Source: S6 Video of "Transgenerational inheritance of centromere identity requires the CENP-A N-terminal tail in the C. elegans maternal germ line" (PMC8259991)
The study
The authors work with the nematode C. elegans, whose chromosomes carry centromeres along their whole length. They ask what the N-terminal tail of CENP-A, the histone H3 variant that marks centromeres, does in the germ line and in dividing embryonic cells. They deleted the first 99 amino acids of the endogenous protein (Δ-tail).

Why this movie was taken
It follows a kinetochore component, ROD-1, fused to GFP (the grey signal), in a live embryo during its first division. The embryo is an F2: its mother was homozygous for Δ-tail, and her own mother was heterozygous (full-length/Δ-tail). A companion movie, S5, shows ROD-1::GFP in an embryo from a heterozygous mother. Embryos were dissected out, mounted on agarose and imaged at 20°C on a spinning disk microscope with a 63× objective. Stacks of 10 sections 1 µm apart were taken every 10 s. Single panel; no clock or scale bar is visible in the frames checked, and how the stack is displayed is not stated.

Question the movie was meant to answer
Where is ROD-1 during the first division of an embryo from a Δ-tail homozygous mother, and does its distribution change over time?

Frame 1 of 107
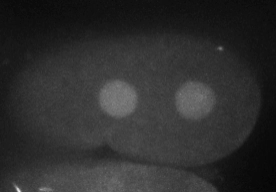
The one-cell embryo is preparing for its first mitosis: its two pronuclei, one from the oocyte and one from the sperm, are still apart in a common cytoplasm. Both are round and intact, and ROD-1::GFP fills them fairly evenly above the cytoplasmic level, with no lines or spots to suggest assembled kinetochores. The indentation on one side of the embryo is probably the pseudocleavage furrow, which fits this stage, before the pronuclei meet. I cannot yet tell which pronucleus is maternal.

Normally the pronuclei meet, their envelopes break down, and the chromosomes align on a shared spindle. In C. elegans, CENP-A chromatin directs kinetochore assembly along the length of each chromosome, through CENP-C and then KNL-1 and NDC-80. ROD-1, part of the Rod–Zw10–Zwilch complex, joins the outer kinetochore and helps bring in Spindly and dynein, which act in microtubule capture and checkpoint control.

ROD-1 therefore reports whether centromeric chromatin can still build an outer kinetochore when the mother supplied only tail-less CENP-A. If it can, ROD-1 should form bright threads on the chromosomes already in late prophase, before envelope breakdown, as it does in companion movie S5 and in other work [PMC6224608]; if not, it should stay diffuse and then disperse. Nuclear ROD-1 now shows only that the protein is present and enriched there, not that kinetochores have formed.

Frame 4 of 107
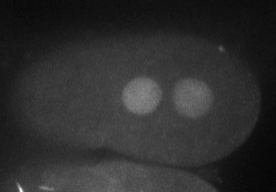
The oocyte pronucleus is being hauled toward the sperm pronucleus. In one 10 s imaging step one pronucleus crosses most of the gap while the other barely shifts, which settles the question left open earlier: the mover is probably maternal, and the nearly stationary one, paternal, marks the posterior half. If the embryo is a typical 50 µm long, the mover travelled roughly 5 µm, about 0.5 µm/s, a speed that fits the fast phase of migration (a peak near 0.4 µm/s can be inferred from other work [PMC5838244]). In other work, dynein anchored on the nuclear envelope by ZYG-12 drives this phase by walking along microtubules from the sperm centrosomes. The motion therefore tests that machinery, not the kinetochores.

The side indentation has largely flattened, supporting its identity as a pseudocleavage furrow, now relaxing as cortical contractility subsides.

ROD-1 remains diffuse inside both round pronuclei, with sharp borders suggesting intact envelopes. Loss of the CENP-A tail has not visibly prevented nuclear enrichment of ROD-1 or pronuclear migration; kinetochore assembly is still untested.

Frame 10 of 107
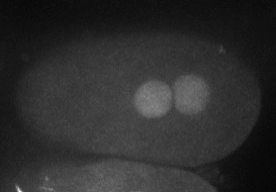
The two pronuclei have now met, or very nearly so, in the posterior half, bringing both parental genomes to the place where they can share one spindle. The oocyte pronucleus covered only about 2 µm in 20 s (again assuming a 50 µm embryo), several times slower than before, while the sperm pronucleus hardly moved. Dynein pulling probably brought the envelopes together and the mover slowed on contact. The sperm pronucleus is flattened on its facing side, as expected if the two press together, and the thin dark seam indicates that they remain separate compartments. The centrosomes probably lie beside this seam, but they are unlabelled.

The side indentation is now gone, completing pseudocleavage relaxation. Movement of the pair to the cell centre and rotation normally come next; neither is evident yet.

ROD-1 remains diffuse and nuclear, with no chromosome-like lines. This is not yet a sign of a Δ-tail defect: in the heterozygous-mother embryo of S5, ROD-1 is just as diffuse when the pronuclei first touch.

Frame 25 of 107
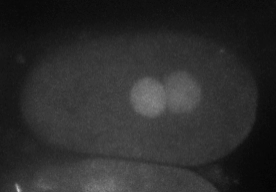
The two pronuclei are now pressed firmly together, and the joined pair is starting to move toward the cell centre. Over about 50 s the dark seam between them closed and the oocyte pronucleus lengthened slightly along the contact, as expected if dynein and astral microtubules still push or pull the envelopes together. The pair stayed nearly in place for the first 30 s, then moved anteriorly by just over 1 µm in 20 s (50 µm embryo assumed), with only a small shift of the embryo's edges, so centration has probably begun. The pronuclei still lie one behind the other along the long axis, so no clear rotation has occurred.

ROD-1 remains diffuse in both nuclei, without chromosome-like lines. In S5 the first faint ROD-1 spots appear at about this time after contact, so their absence here is not yet informative. The sperm pronucleus looks dimmer and softer-edged, but this probably reflects a shift in depth rather than leakage, since it still stands above the cytoplasm. Both envelopes therefore seem to hold.

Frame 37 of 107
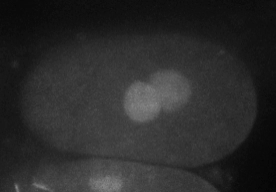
The joined pronuclei are now centring and beginning to rotate, which will bring both genomes to mid-cell and help set the spindle along the long axis. Over about 40 s the pair moved roughly 2 µm anteriorly (50 µm embryo assumed) while the embryo's ends stayed nearly fixed, so centration is now clear. The pair is still posterior of centre. The line joining the pronuclei swung from about 10° to just over 20° off the long axis, mostly midway through the interval.

In other work, dynein pulls on astral microtubules to turn and centre this complex. The unlabelled centrosomes probably sit on opposite sides of the contact, so they should be turning toward the long axis. The pronuclei also overlap more, through tighter pressing or a tilt in depth.

ROD-1 remains diffuse in both nuclei, without chromosome-like lines, and the envelopes still appear to retain it. In S5, at a similar time after contact, one still-round pronucleus already carries clear ROD-1 spots. Their absence here is an early hint that kinetochore assembly is failing, although a slower cell cycle could also explain it.

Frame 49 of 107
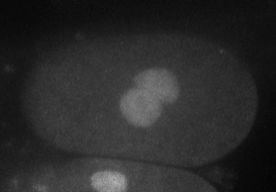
The joined pronuclei are now turning decisively, bringing the centrosomes toward the long axis before spindle assembly. Over about 40 s the line joining them swung from just over 20° to about 50° off that axis, fastest in the last 10 s. The sperm pronucleus did most of the moving, about 3 µm, while the oocyte pronucleus shifted about half as far to the opposite side. The pair's midpoint advanced only about 1.5 µm and remains slightly posterior. Unequal dynein pulling on the two unlabelled asters would probably produce this turn, and the Δ-tail mother's embryo performs it without visible failure.

The sperm pronucleus has sharpened and now nearly matches its partner, supporting the earlier view that its dimness came from depth, not leakage. ROD-1 is still diffuse in both nuclei, so envelopes seem intact. In S5, by this stage of rotation, one pronucleus carries several bright ROD-1 threads; having none here points to weak or failed kinetochore assembly in late prophase.

In the neighbouring embryo, short ROD-1 bars fade while a separate nucleus brightens and sharpens. The bars could be mitotic chromosomes or ROD-1 filaments, which GFP-tagged ROD-1 is known to form in eight-cell embryos [PMC6224608]. Its genotype is not stated, so it cannot serve as the Δ-tail test.

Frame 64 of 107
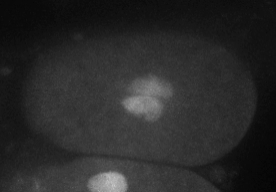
The pronuclei are losing their rounded form and approaching envelope breakdown without forming visible kinetochores. Both shrink over the first 20–30 s of this 50 s interval. Then, over the last 20–30 s, the oocyte pronucleus flattens to about two-thirds of its earlier depth, draws out an anterior point and develops a notch, while the sperm pronucleus flattens and blurs. The membranes are probably being weakened and buckled by microtubule forces, but no envelope marker confirms this.

The dark seam between the genomes is distinct again and now runs nearly along the long axis. The line joining the pronuclei has swung from about 50° to roughly 75° off it, so rotation is close to complete and the pair lies near mid-cell.

ROD-1 looks brighter and uneven in the oocyte pronucleus. The total ROD-1 signal above cytoplasm does not rise while the nuclear area falls by about a quarter, so shrinkage probably concentrates it rather than chromosomes gathering it. No chromosome-like lines are resolved. In S5, pronuclei at a similar shrinking stage hold bright ROD-1 threads, first in one and then in both, so the absence here is a real difference and points to failed outer-kinetochore assembly.

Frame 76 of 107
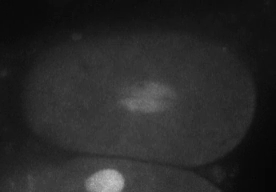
The nuclear barrier now appears to have failed, and ROD-1 is leaving the nuclear space without visibly concentrating on chromosomes. The oocyte pronucleus kept a crisp border for about 10 s of this 40 s interval, then dimmed and blurred within the next 10 s step, so the main permeabilisation probably came there. The embryo's own cytoplasm hardly dims meanwhile, arguing against bleaching.

Both compartments then flatten and stretch along the long axis, their combined width falling from about 9 to 7 µm (50 µm embryo assumed). The residual ROD-1 probably fills a forming spindle region, compressed by microtubules from asters at either end, which are unlabelled. The faint seam between the genomes persists, consistent with membrane remnants, known in other work to last well into mitosis here.

In S5, ROD-1 threads are already bright before the nuclear haze fades, and they then gather into a plate as it does. Here the signal only becomes hazier, with no threads at any point. Mere delay looks unlikely, since breakdown has passed, but weak, unresolved binding remains possible.

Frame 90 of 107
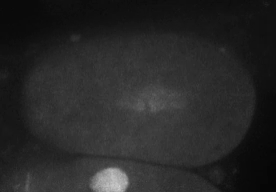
ROD-1 continues to disperse through early mitosis and does not build visible kinetochores. About 60–70 s have passed since the probable permeabilisation, which in other work falls before the metaphase plate is complete (about 120 s [PMC10488725]). In S5, over a similar interval, ROD-1 lies in bright paired lines on a tight plate; nothing of that kind forms here.

Over these 40 s the residual ROD-1 faded steadily and the seam between the genomes dissolved. What remains is a spindle-shaped haze that lengthened from about 11 to 13 µm (50 µm embryo assumed), probably loose ROD-1 within a growing spindle. A similar haze surrounds the plate in S5, so the haze itself is not the defect.

A notch about 1 µm wide opened early in the interval and remains across mid-spindle, in the half derived from the oocyte pronucleus. It is probably an unlabelled mass of chromosomes excluding ROD-1; in S4, where chromosomes are labelled, Δ-tail embryos carry disorganised chromosome masses at mid-spindle. The faint patches flanking it could be weak kinetochores, but they are broad and do not brighten.

The neighbouring embryo's ROD-1 sharpened into a thin bar, a metaphase plate or a ROD-1 filament. The embryo's own cytoplasm barely dims, again arguing against bleaching. ROD-1 recruitment to chromosomes therefore appears poor here.

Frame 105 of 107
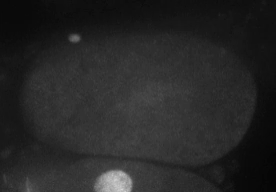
The embryo has now lost nearly all ROD-1 concentration in its spindle region, without resolving a chromosome-associated kinetochore signal. The central notch and its flanking patches faded within 10–20 s, weakening the case for stable paired kinetochores; the chromosome mass may have spread along the spindle, as Δ-tail chromosomes do in S4, but it is unlabelled here. The remaining haze faded over the whole 50 s, with no clear lengthening, and is now almost level with the cytoplasm. Loose ROD-1 probably equilibrated as the spindle changed. The embryo's cytoplasm hardly dims over the same time, so bleaching does not explain it.

About 110–120 s after probable envelope breakdown, the embryo shows neither a cleavage furrow nor re-formed nuclei. That is not a defect: it is too early for either. In S5 the spindle haze fades to a similar level after anaphase, also without a furrow or new nuclei by the movie's end. The difference lies earlier, in the missing kinetochore stage.

The neighbour's ROD-1 bar stays in place; a fainter structure beside it appears intermittently, with no sign that the two moved apart, so anaphase cannot be inferred. The small anterior body, perhaps a polar body, brightens about fourfold.

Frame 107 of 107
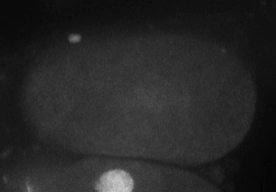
The embryo did not visibly change over this last step of about 10 s: ROD-1 remains almost evenly spread, with only a trace of haze at mid-cell. About 120 s after probable envelope breakdown, it still shows no ROD-1 lines on chromosomes. No furrow or new nuclei are visible either, but this is too early to expect them, and the S5 embryo shows neither by its last frame. The movie ends before showing whether this embryo divides.

ROD-1 thus went from nuclear, to diffuse around the spindle, to cytoplasmic, without a resolved kinetochore stage. In S5 the start and end look alike, but ROD-1 passes through threads in prophase, a plate, and separating anaphase lines in between. That points to a failure to build or retain the outer kinetochore, since the protein was present and reached both nuclei.

This does not show that CENP-A is on the chromosomes. It may never have been loaded, or it may be loaded but unable to recruit CENP-C and KNL-1; ROD-1 alone cannot separate these. Companion movie S8 shows no resolved chromosome signal for the CENP-C homologue HCP-4 in such an embryo, which would place the fault at or above CENP-C; CENP-A imaging would narrow it further.

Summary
In *C. elegans*, CENP-A chromatin normally directs outer-kinetochore assembly, which recruits ROD-1. The file shows each stack three times, so its 107 frames are 36 stacks, about 350 s. Both pronuclei concentrated diffuse ROD-1 before mitosis. The oocyte pronucleus migrated to the sperm pronucleus at up to about 0.5 µm/s and they met by about 30–40 s. The pair then centred, clearly by 120 s, and had largely rotated by about 210 s, probably under dynein pulling on microtubules. These movements resemble those in S5, so the cell's early polarity and motor machinery worked.

At about 230 s the nuclear ROD-1 signal abruptly lost its border, probably as the envelopes became permeable. ROD-1 then occupied a spindle-shaped haze, which lengthened from about 11 to 13 µm between 250 and 290 s (assuming a 50 µm embryo). A narrow dark gap, probably chromosomes, crossed part of mid-spindle for about 40 s. The haze nearly vanished by 350 s. Nuclear entry of ROD-1 occurred, but its transfer to chromosomes appears to have failed.

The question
ROD-1's distribution changes: it is diffuse in both pronuclei (frames 1–67), becomes a spindle-region haze after probable envelope breakdown (70–100), and is almost uniformly cytoplasmic by 103–107. It never forms a resolved line or plate on chromosomes. In S5, ROD-1 forms threads in a still-round pronucleus before envelope breakdown, then a plate, then two separating lines, before fading. The defect is therefore the missing kinetochore stage, already evident in late prophase; the haze and the uniform ending are shared with S5. The faint patches beside the gap in frames 79–90 are the only possible kinetochore signal, and they do not persist.

The movie answers the localisation question clearly, except that weak binding cannot be excluded. It answers only partly why: there is no chromosome or CENP-A marker, and one embryo per genotype cannot establish frequency. S8 shows no resolved HCP-4 (CENP-C) on chromosomes in such an embryo, while S2 shows KNL-2 on chromosome-like structures later in division. The fault may thus lie between KNL-2 and CENP-C, in loading CENP-A or in what it recruits.

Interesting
1. Residual ROD-1 stayed in a spindle-shaped zone for about 100 s. HCP-4 in S8 does something similar, and the S5 haze surrounds a normal plate, so retention is not specific to kinetochore failure. In other work, free GFP and free histone leave after envelope breakdown while selected proteins are held in the spindle region [PMC9273622]. I am fairly sure of the retention, unsure of its cause. Photobleaching ROD-1 with tubulin and envelope markers would separate trapping from binding.

2. The movie stops about 120 s after probable envelope breakdown, too early to judge furrowing or nuclear re-formation; anaphase in controls begins around 140–180 s [PMC6303103, PMC10488725]. Nothing here shows a mitotic delay. S4 shows Δ-tail chromosomes stretched between poles instead of aligned. Longer imaging with histone and tubulin markers would show how this embryo ends.

3. The small anterior body, perhaps a polar body, brightened several-fold in the last 40–50 s as embryonic ROD-1 dispersed. It might import ROD-1 or assemble it on chromatin by another route, although it could have moved in depth. I am sure of the brightening, unsure of its identity. Histone and membrane markers, with full stacks and CENP-A imaging, would test these possibilities.

